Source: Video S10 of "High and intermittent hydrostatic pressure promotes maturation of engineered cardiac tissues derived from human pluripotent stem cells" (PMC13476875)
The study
The authors build engineered cardiac tissues (ECTs) from human iPSC-derived cardiomyocytes, endothelial cells and mural cells in collagen and Matrigel. They test what intermittent hydrostatic pressure (50 kPa, 1 h/day for 3 days after 2 weeks of pre-culture) does to them.

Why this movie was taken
Some ECTs also had an extra week of dynamic culture. This one is listed as Pressure (-), Dynamic (+), the comparison for pressure-treated tissue. It is a single microscope view with no fluorescent marker described. The tissue is paced electrically (30 V peak-to-peak, 4 ms pulses in the methods). The printed text "Stimulation on: 400 ms" gives the interval between pulses; methods describe shortening it from 1000 ms (1 Hz) to 500 ms (2 Hz). The exact iPSC line, frame interval and scale are not given.

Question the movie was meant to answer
How does the tissue's contraction motion respond as the pacing frequency changes?

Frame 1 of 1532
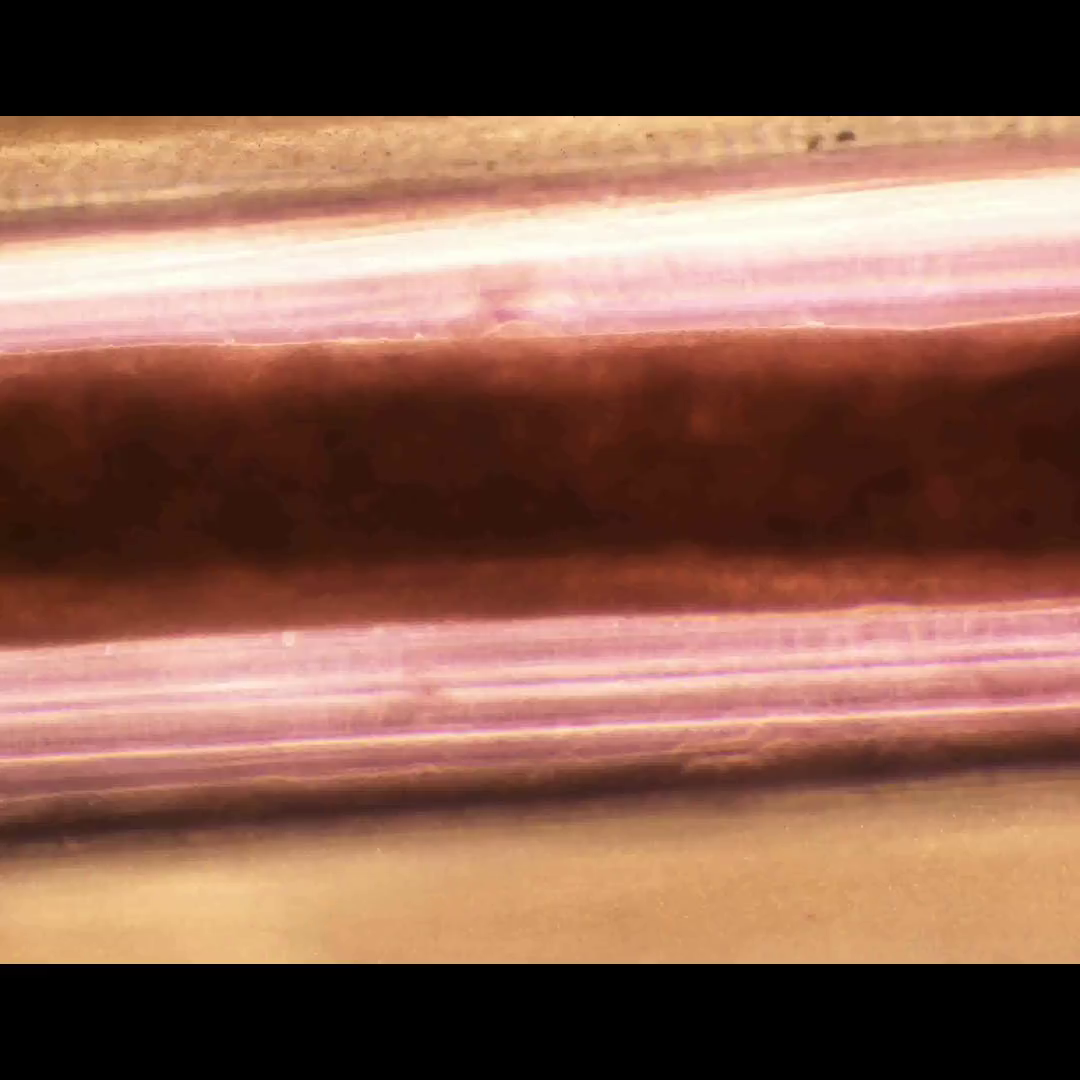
The engineered tissue is a compacted cable of human iPSC-derived cardiomyocytes, endothelial cells and mural cells in collagen and Matrigel. Its cells pack densely enough to block transmitted light, making the unstained core opaque, while its thinner margins let some light through. The smooth, nearly parallel edges suggest that the cells have pulled the gel into a cord under lengthwise tension, as such tissues generally do; the clear, streaked bands alongside are probably the culture holder or channel.

In cardiac muscle, a pacing pulse depolarises cardiomyocytes, and gap junctions spread the excitation. Calcium entering through L-type channels triggers further release from the sarcoplasmic reticulum, and sarcomeres shorten until SERCA and Na⁺/Ca²⁺ exchange clear the calcium. Shorter intervals leave less time for channels to recover, calcium stores to refill and muscle to relax. The experiment therefore asks whether each pulse still produces a beat, and how large that beat is, as pacing quickens.

At this moment the cable is intact, with no visible break or constriction along the filmed segment. One still cannot show whether it is resting or mid-beat, and no pacing label appears yet, so this frame serves only as a positional reference. Individual cells and sarcomeres are not resolved.

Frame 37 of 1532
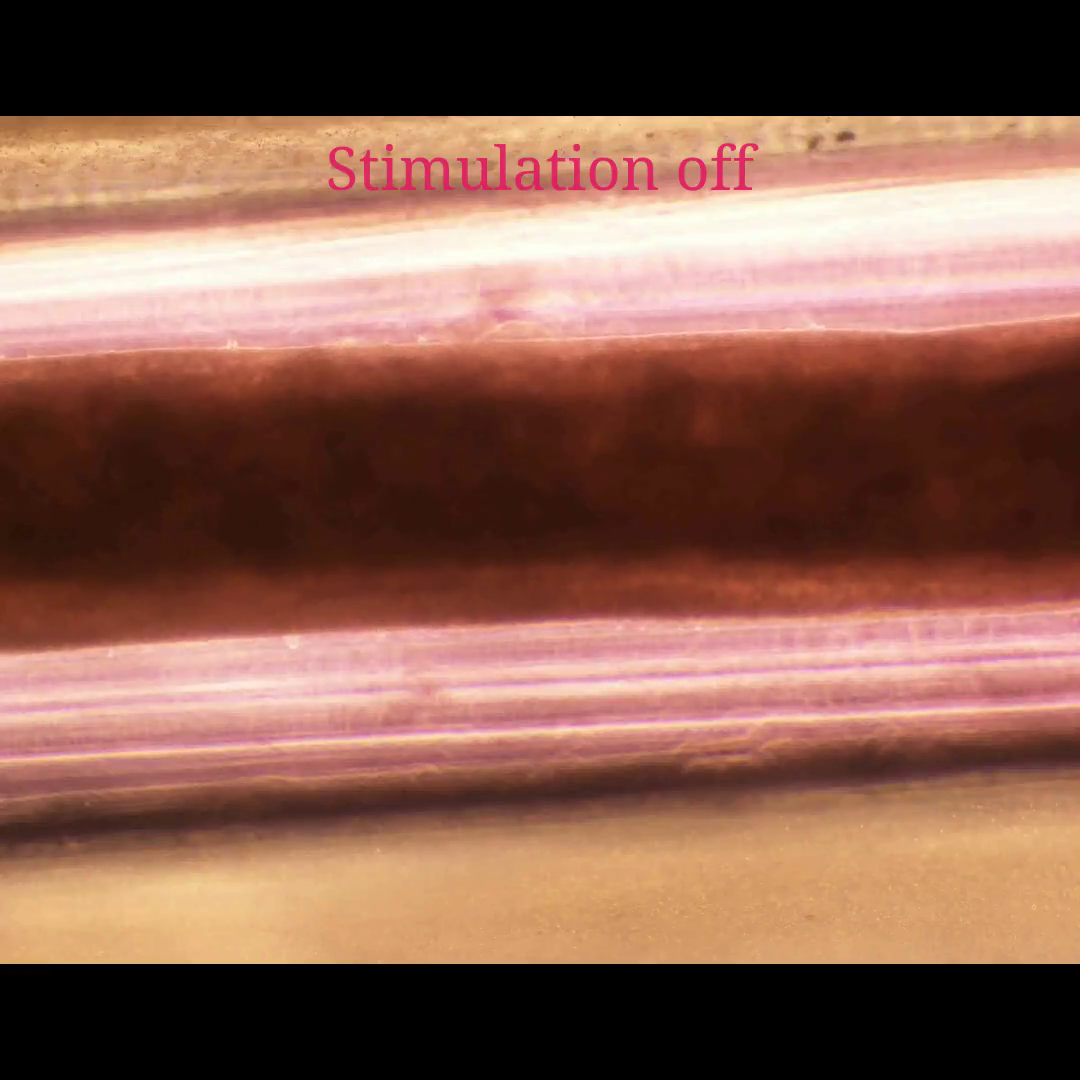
The cable is beginning a spontaneous contraction, because it moves while the label reads "Stimulation off". It holds one position until about frame 30. Surface particles are then pulled along the cable first, and a few frames later both edges swing sideways together, still moving at the current frame. The clear bands and surroundings stay put, so this is not stage drift, and the bands are more likely part of the holder or channel. The lengthwise pull coming first suggests that muscle farther along the cable shortens before this segment is carried sideways, as expected if shortening acts on a slightly curved or unevenly loaded cable. Overall width hardly changes.

Human iPSC-derived cardiomyocytes often beat unpaced: weak inward-rectifier potassium current leaves the resting potential depolarised and unstable [PMC10105952], while HCN current and calcium release can drive it to threshold. Which of these acts here is not visible. The earlier quiet frames are the likely resting position, but relaxation and a repeat beat are needed to confirm an intrinsic rhythm.

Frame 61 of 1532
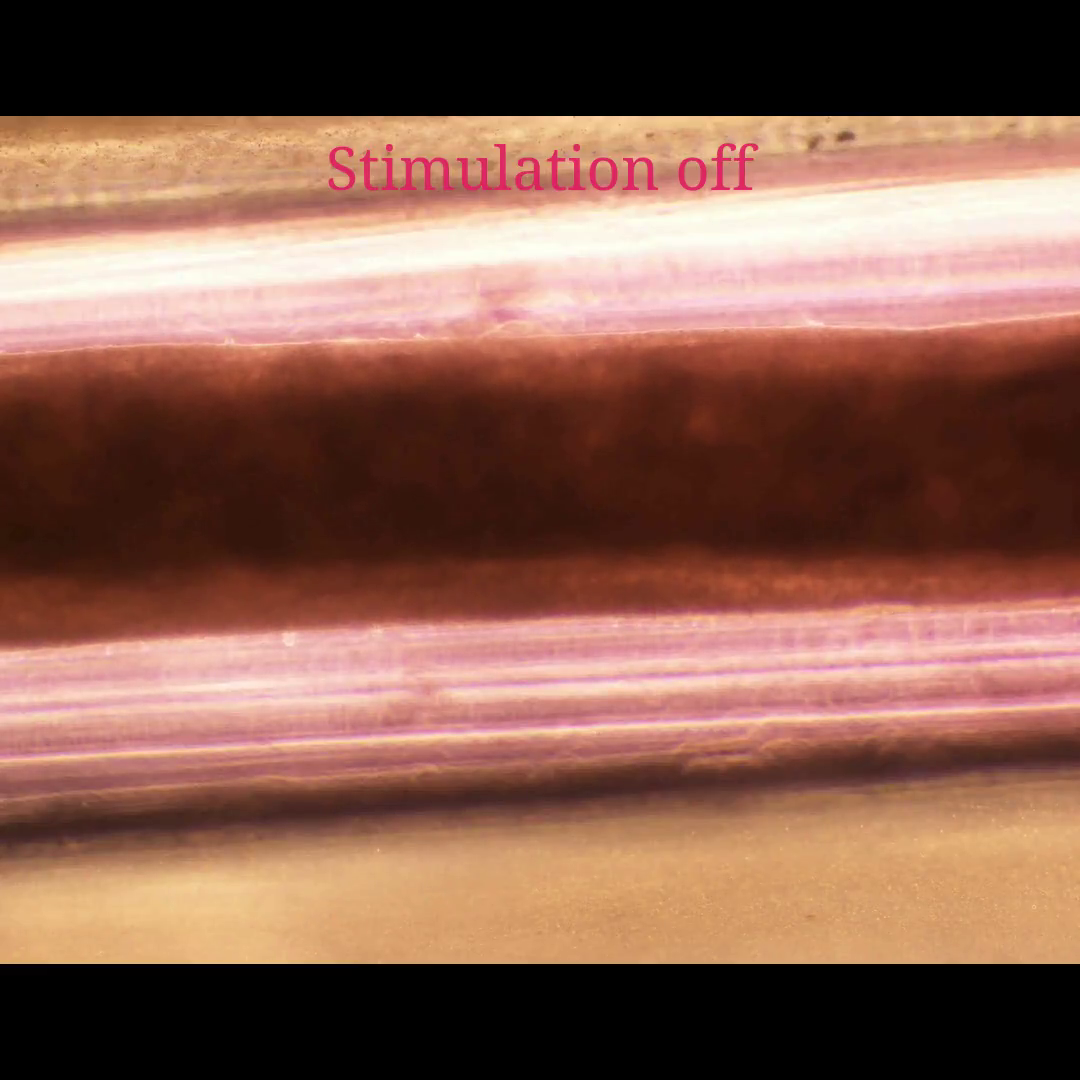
The cable finishes contracting and relaxes, completing a beat that began without stimulation. It is still shortening at the start of the interval and swings farthest at about frame 43. Both edges then fall back quickly, most of the way by frame 49, and creep home by the current frame with "Stimulation off" still showing. The return to the starting position confirms a contraction and excludes slow drift. A single beat does not yet establish a rhythm.

The surface particles show that the segment is carried by length changes elsewhere as well as its own. Their lengthwise shift has already run back by the sideways peak, overshoots slightly during relaxation and then recovers, so pull from the two sides of the segment is probably not balanced at every moment. In cardiomyocytes, SERCA and Na⁺/Ca²⁺ exchange lower cytosolic calcium, cross-bridges detach, and the stretched matrix and holder pull the tissue back. From onset to about 90% relaxation the beat lasts roughly 20 frames, and the final creep is probably slow elastic recoil. The quiet position reached here is diastole, the reference for judging later beats.

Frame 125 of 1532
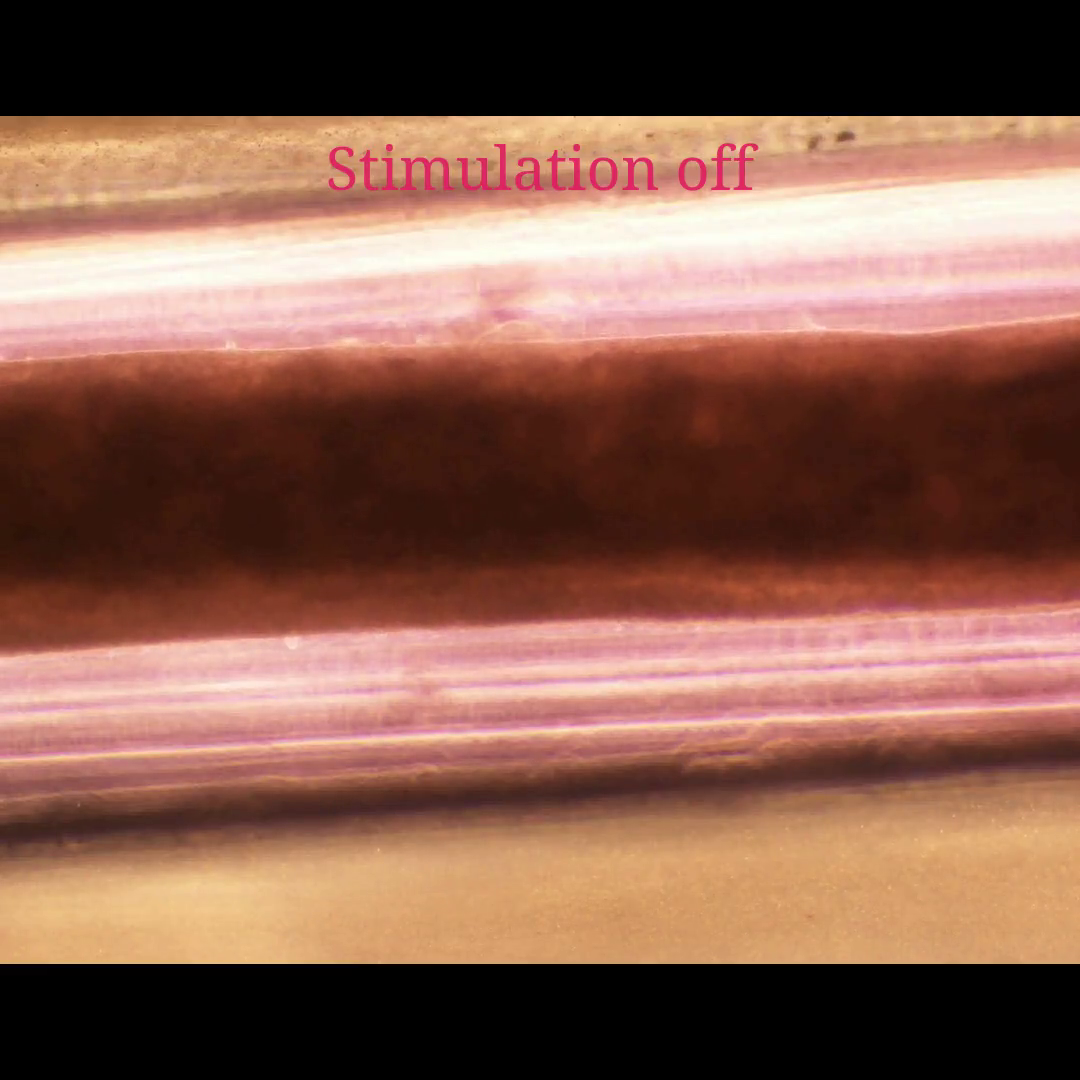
The cable reaches the peak of a second spontaneous contraction, which establishes intrinsic beating over a one-off movement. It lies still at its resting position from about frame 64 to 110. The surface particles then slide along the cable, and both edges follow sideways to their farthest point at about the current frame, with "Stimulation off" still showing. The sequence repeats the first beat: the lengthwise pull comes first and in the same direction, the surrounding bands stay fixed, and the overall width hardly changes. The same region probably leads both beats.

The two onsets are about 80 frames apart with no beat between them. Two onsets give one interval, so regularity is untested. The abrupt start after a still diastole fits a shared action potential spreading through gap-junction-coupled cardiomyocytes, probably from cells that depolarise slowly to threshold; the pacemaking site is not visible. This intrinsic rate matters for pacing: pulses must usually arrive faster than it to take control of the tissue.

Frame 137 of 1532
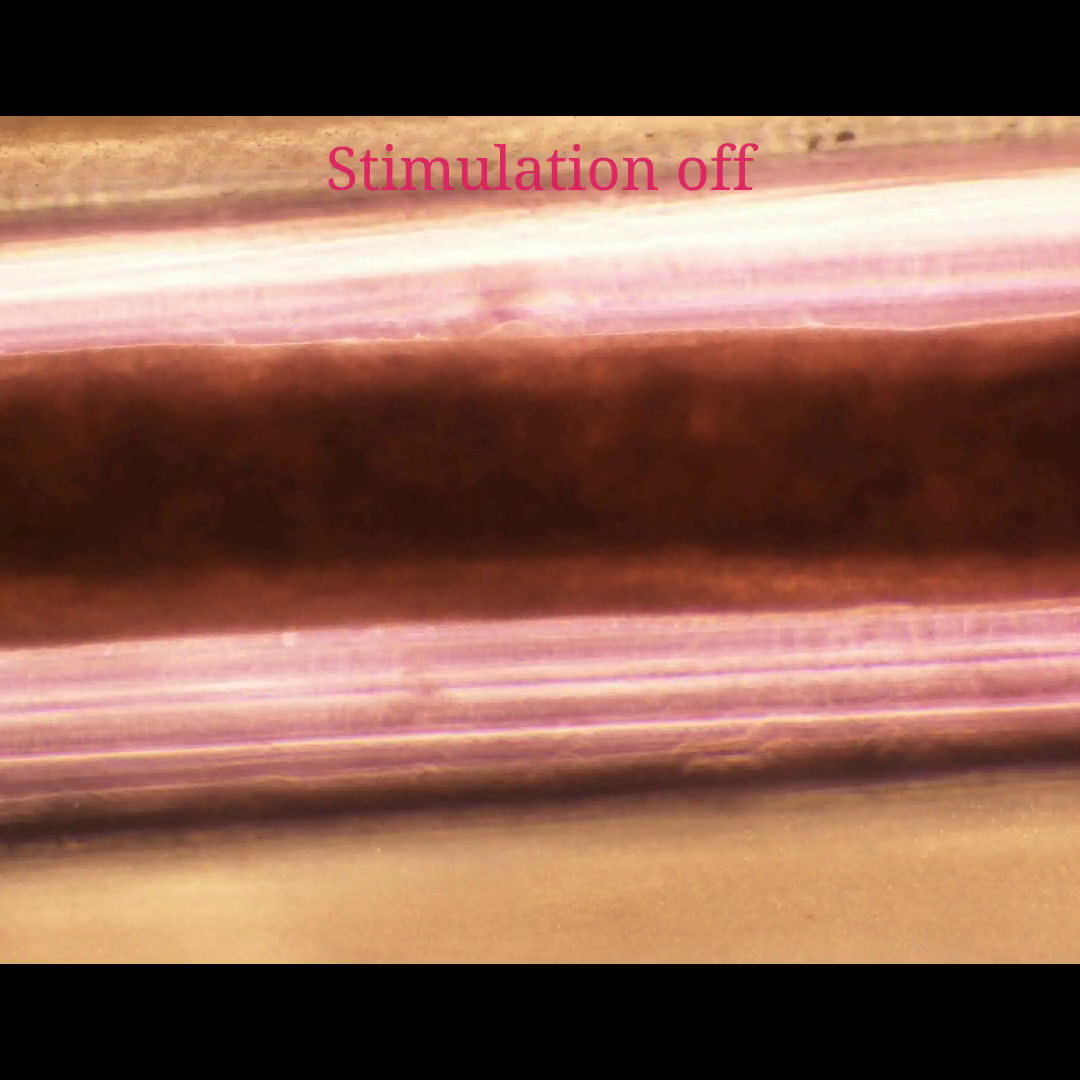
The cable relaxes from its second spontaneous beat. Both edges swing back together, with most of the return complete within about eight frames, and settle almost exactly at the resting position held before the beat, while "Stimulation off" remains. The return to that position rules out a sustained contraction, and the previous frame was close to peak contraction.

The displacement is uneven: along one edge, one end of the visible segment swings farther than the other, while overall width changes little. The cable therefore tilts slightly as tension falls, perhaps because holder attachment or muscle content varies along it, so edge travel is not a direct measure of force. In cardiomyocytes, SERCA and Na⁺/Ca²⁺ exchange clear calcium, cross-bridges detach and elastic recoil restores length. A rapid return leaves a long diastole at this slow intrinsic rate, a margin that faster pacing will shorten.

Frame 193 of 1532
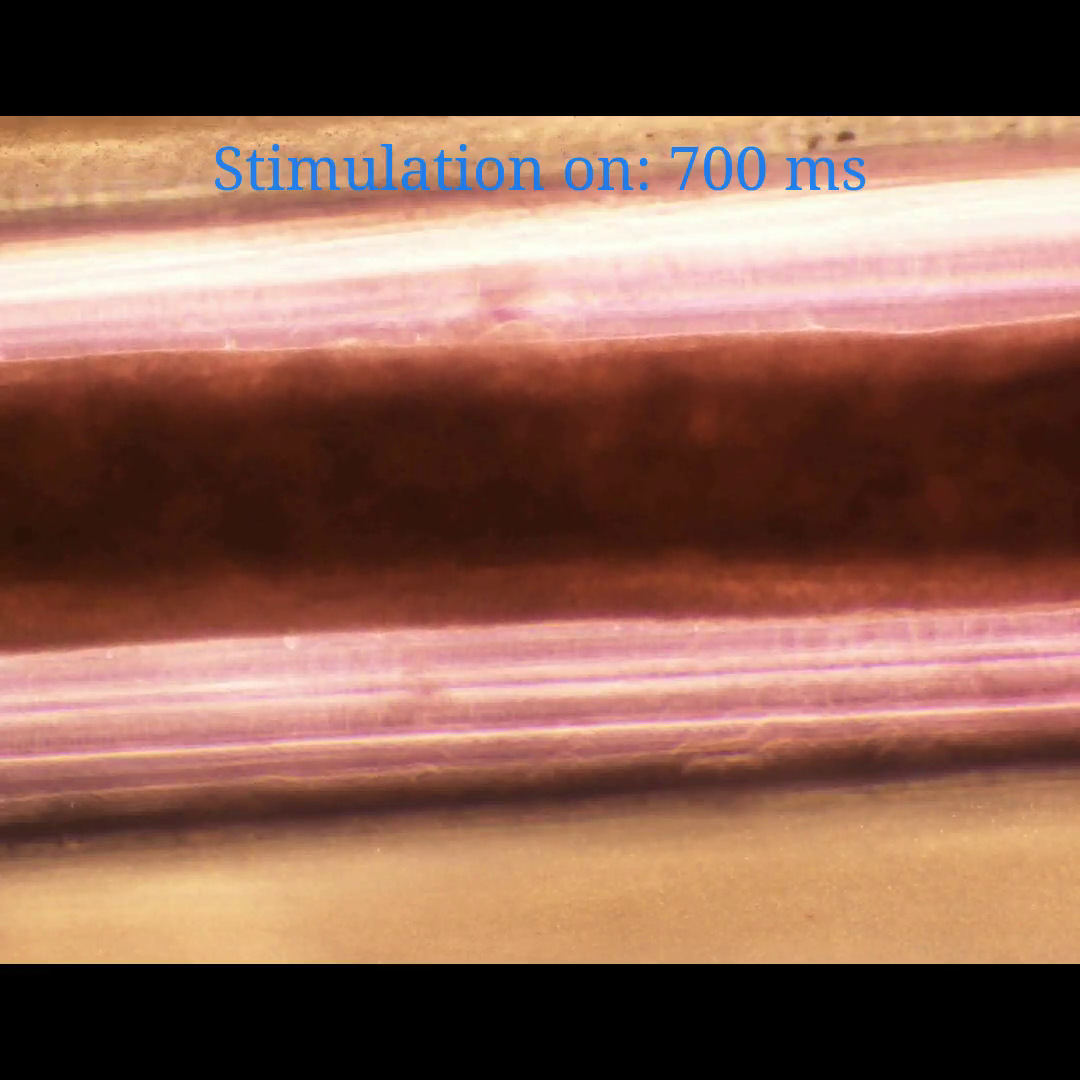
The cable rests after its second spontaneous beat, then contracts twice in quick succession as pacing takes hold. It lies still until about frame 160, swings out and back with a peak near frame 172, and is at the peak of the next contraction now. The first of these follows the spontaneous beat by only about 48 frames, much sooner than the roughly 80-frame intrinsic interval, and the two new peaks are 21 frames apart. The label reads "Stimulation on: 700 ms" only from about the current frame. Pulses had therefore probably begun about a second before it appeared, if 21 frames correspond to one 700 ms interval.

The tissue does not return fully to rest between the two contractions, though it comes close. Both peaks are somewhat lower than the spontaneous ones, and the surface particles slide much less along the cable. Field pulses that depolarise many cardiomyocytes almost at once would balance the pull from the two sides, whereas a spontaneous beat must spread from one site through gap junctions; this is an inference. Capture needs each pulse to bring enough cells to threshold, and continued beating at this interval would show it.

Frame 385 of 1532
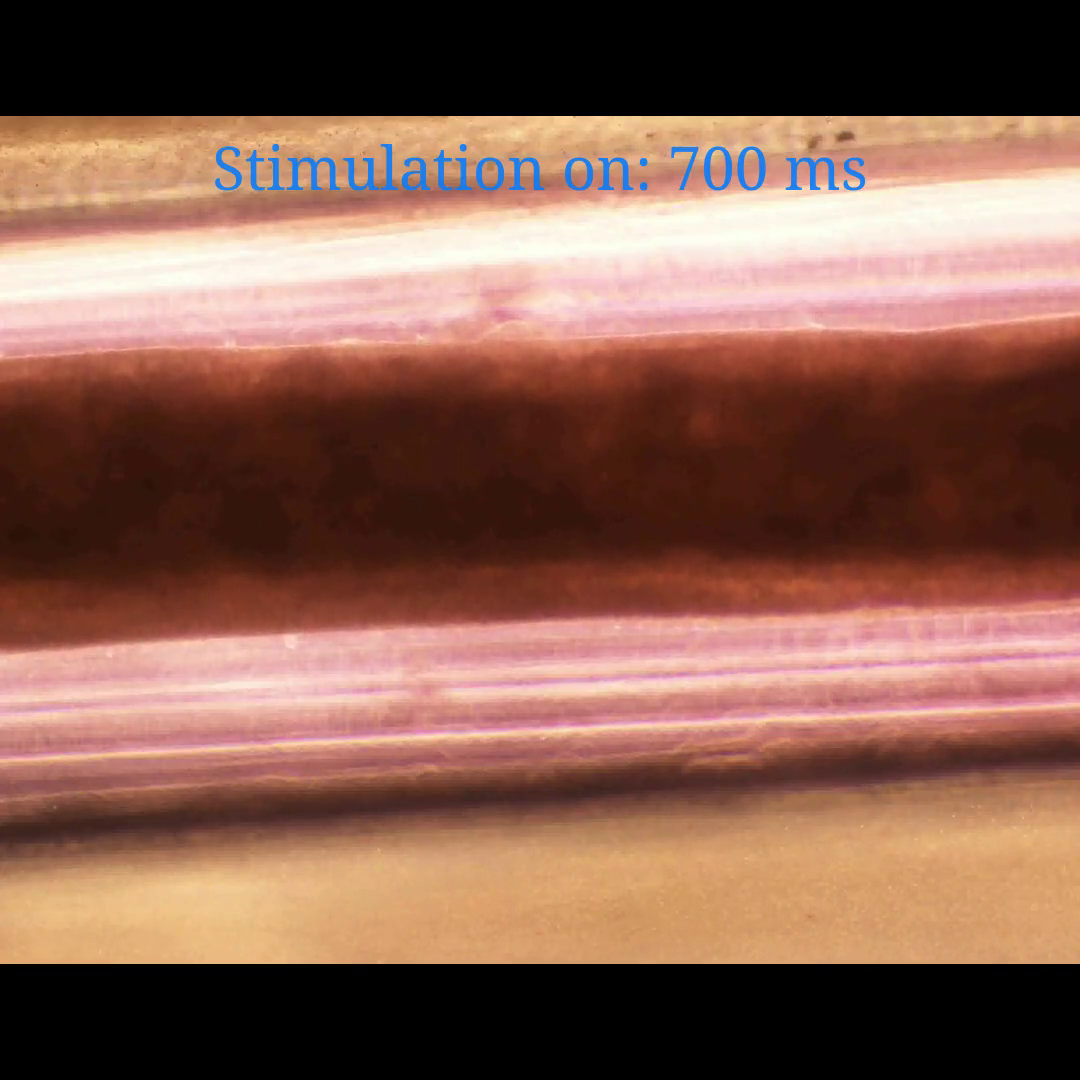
The cable contracts in step with the 700 ms pacing, one beat for each pulse. Both edges swing out and back every 21 frames without a skipped or extra beat through the whole interval, while the holder stays fixed. If the movie runs at 30 frames per second, that is exactly 700 ms. The spontaneous rhythm, roughly four times slower, has disappeared, so the pulses have taken control: each arrives before the intrinsic pacemaker reaches threshold.

Beat size is steady from start to finish. The cable relaxes to within about 15% of its peak displacement before the next contraction, so 700 ms is almost enough for a whole mechanical beat. L-type channels probably recover, and SERCA and Na⁺/Ca²⁺ exchange clear most of the calcium between pulses, but not quite all of the tension falls. Peaks are a little lower than in the spontaneous beats, as would be expected if calcium stores had less time to refill, although more synchronous activation could also change how the cable swings. No contracture develops: the relaxed level does not drift upward. The current frame catches the tissue relaxing from a beat.

